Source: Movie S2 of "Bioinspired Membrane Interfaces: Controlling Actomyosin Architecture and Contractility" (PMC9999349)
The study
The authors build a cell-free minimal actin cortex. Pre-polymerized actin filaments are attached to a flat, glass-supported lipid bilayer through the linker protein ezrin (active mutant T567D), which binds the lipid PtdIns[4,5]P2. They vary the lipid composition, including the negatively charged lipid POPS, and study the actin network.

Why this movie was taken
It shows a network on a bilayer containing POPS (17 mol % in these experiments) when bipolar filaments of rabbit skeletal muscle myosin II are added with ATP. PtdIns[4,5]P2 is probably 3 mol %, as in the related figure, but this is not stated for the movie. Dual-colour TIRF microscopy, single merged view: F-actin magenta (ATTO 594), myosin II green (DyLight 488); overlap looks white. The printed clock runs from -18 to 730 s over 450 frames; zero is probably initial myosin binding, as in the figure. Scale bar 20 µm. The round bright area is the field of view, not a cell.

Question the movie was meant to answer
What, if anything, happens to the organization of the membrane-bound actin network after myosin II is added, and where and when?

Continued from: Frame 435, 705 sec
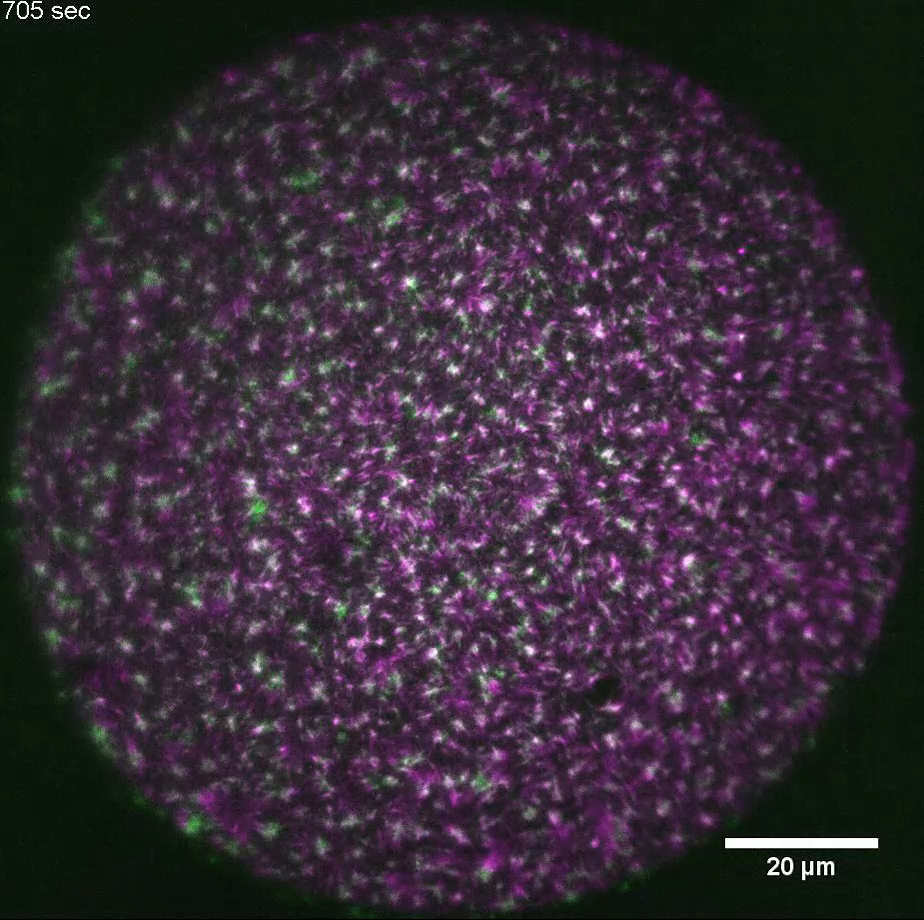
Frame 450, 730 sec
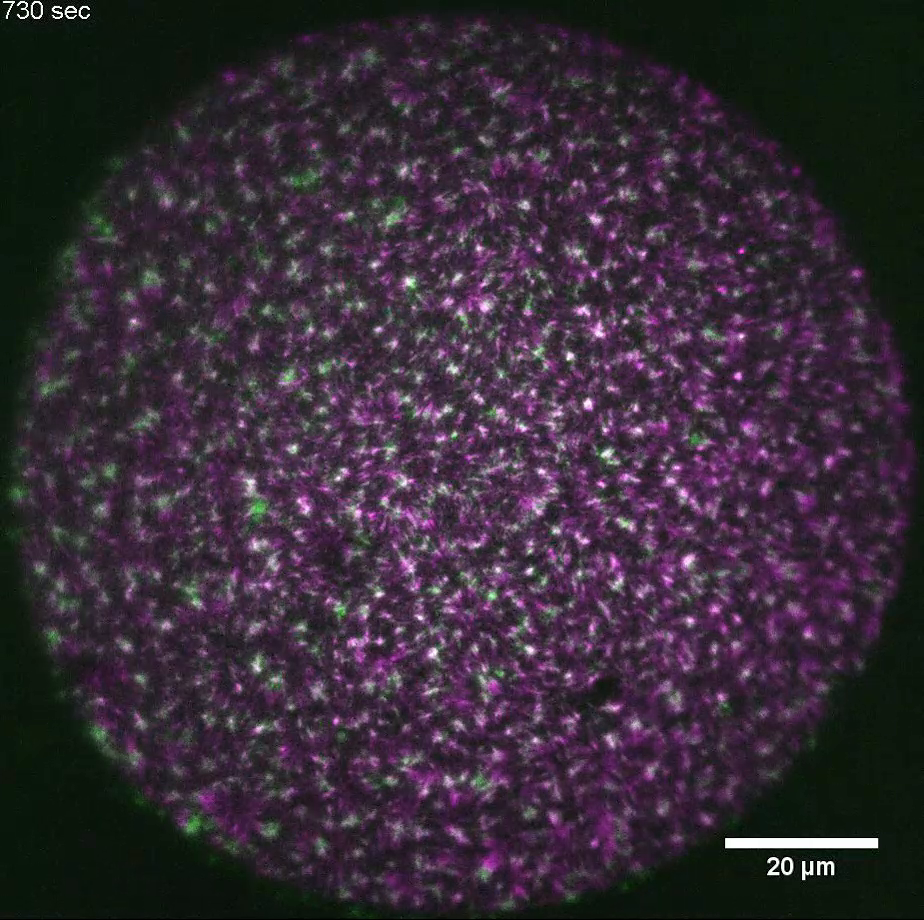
The actin network ends the movie as it has been for several minutes: stalled. From 705 to 730 s, nodes, the short bundles splaying from them and the curved bundle row match one to one, with no merging, dispersal or flow, and the large gap keeps its place. Isolated myosin patches in the left half also stay put. The one exception is myosin above and to the right of the large gap, where the recent faint patch brightens and extends in the last ten seconds, so myosin is probably still arriving; nearby actin does not visibly move toward it.

Nothing here separates motors still pulling against ezrin anchorage from motors acting only as crosslinkers. The lasting pattern does show that, without actin turnover, the clusters neither relax nor coarsen into fewer, larger ones on this timescale. So myosin's answer to this POPS-containing cortex is an early, field-wide but short-ranged contraction into many small clusters, which then persist. Whether POPS itself sets that short range, for example by altering anchorage, cannot be judged without a bilayer lacking it.

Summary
Ezrin holds a dense actin mat on the lipid bilayer, and bipolar myosin II filaments supply the force, fuelled by ATP. From -18 to -5 s the mat is nearly continuous and stable, with filaments aligned in curved patches. Myosin arrives from about -3 s, texture coarsens by 2 s, and by 15-22 s short bundles and actin-poor gaps cover the field, with myosin overlapping compact spots. Through 58 and 135 s these spots sharpen into many small, aster-like nodes, some with splayed bundles, while actin between them thins. Nodes are reworked and shift by a fraction of a micrometre in the first minute. Myosin probably slides neighbouring filaments and gathers them, whereas limited connectivity and ezrin drag probably keep transport to a few micrometres. Change is slow by 230 s and nearly absent from 325 to 730 s: nodes stay in place without clear merging or dispersal. The actin signal falls fastest in the first minute after myosin arrives, 0.2-0.3% per second, so some filaments may be lost then; the later fade of about 0.06% per second fits bleaching. Without turnover, the pattern persists, whether under balanced tension or through myosin acting as a crosslinker.

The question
After myosin arrives, the continuous actin mat reorganizes into many small actomyosin clusters across the whole visible field, rather than contracting toward one centre. Comparing -18 and -5 s with 2-22 s shows the onset; 58 and 135 s show the nodes forming; 325, 610 and 730 s show the arrested pattern. The movie answers what, where and when clearly, at the scale of clusters. It answers why only partly: the close timing and overlap implicate myosin, and a companion movie of the study (S1, first in file order) shows myosin landing on a network whose actin barely coarsens in the first two minutes, so myosin arrival alone does not produce the pattern. There is no control without motors or ATP. Filament polarity is unresolved, so "aster" describes shape only. POPS's contribution cannot be judged without knowing how the lipids of the companion bilayers differ.

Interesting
First, neighbouring nodes lie only about 2 µm apart and do not coarsen into fewer, larger ones after about 230 s. In a related minimal cortex, clusters merged into larger structures before jamming, and fresh ATP restored remodelling (PMC7175421); here no such late merging is clear. Reach may be set by filament length, connectivity or anchorage. I am confident of the arrest, but unsure of its cause. Varying filament length and ezrin density, adding fresh ATP late, or cutting bundles with a laser would separate these.

Second, the curved row of bundles right of centre stays recognizable through the end, so the mat's initial alignment may guide where myosin builds clusters. Confidence is moderate, from one region. Mapping orientation before myosin and comparing it with later node positions, across aligned and disordered mats, would test this.

Third, late myosin patches, such as the upper-left one beginning at about 505 s and one above and to the right of the large gap from about 680 s, draw in no visible actin. They may be inactive aggregates, or the actin may already be immobilized. The appearance is clear; the explanation is not. Adding labelled active or ATPase-inhibited myosin late, with fresh ATP, would help to distinguish these.

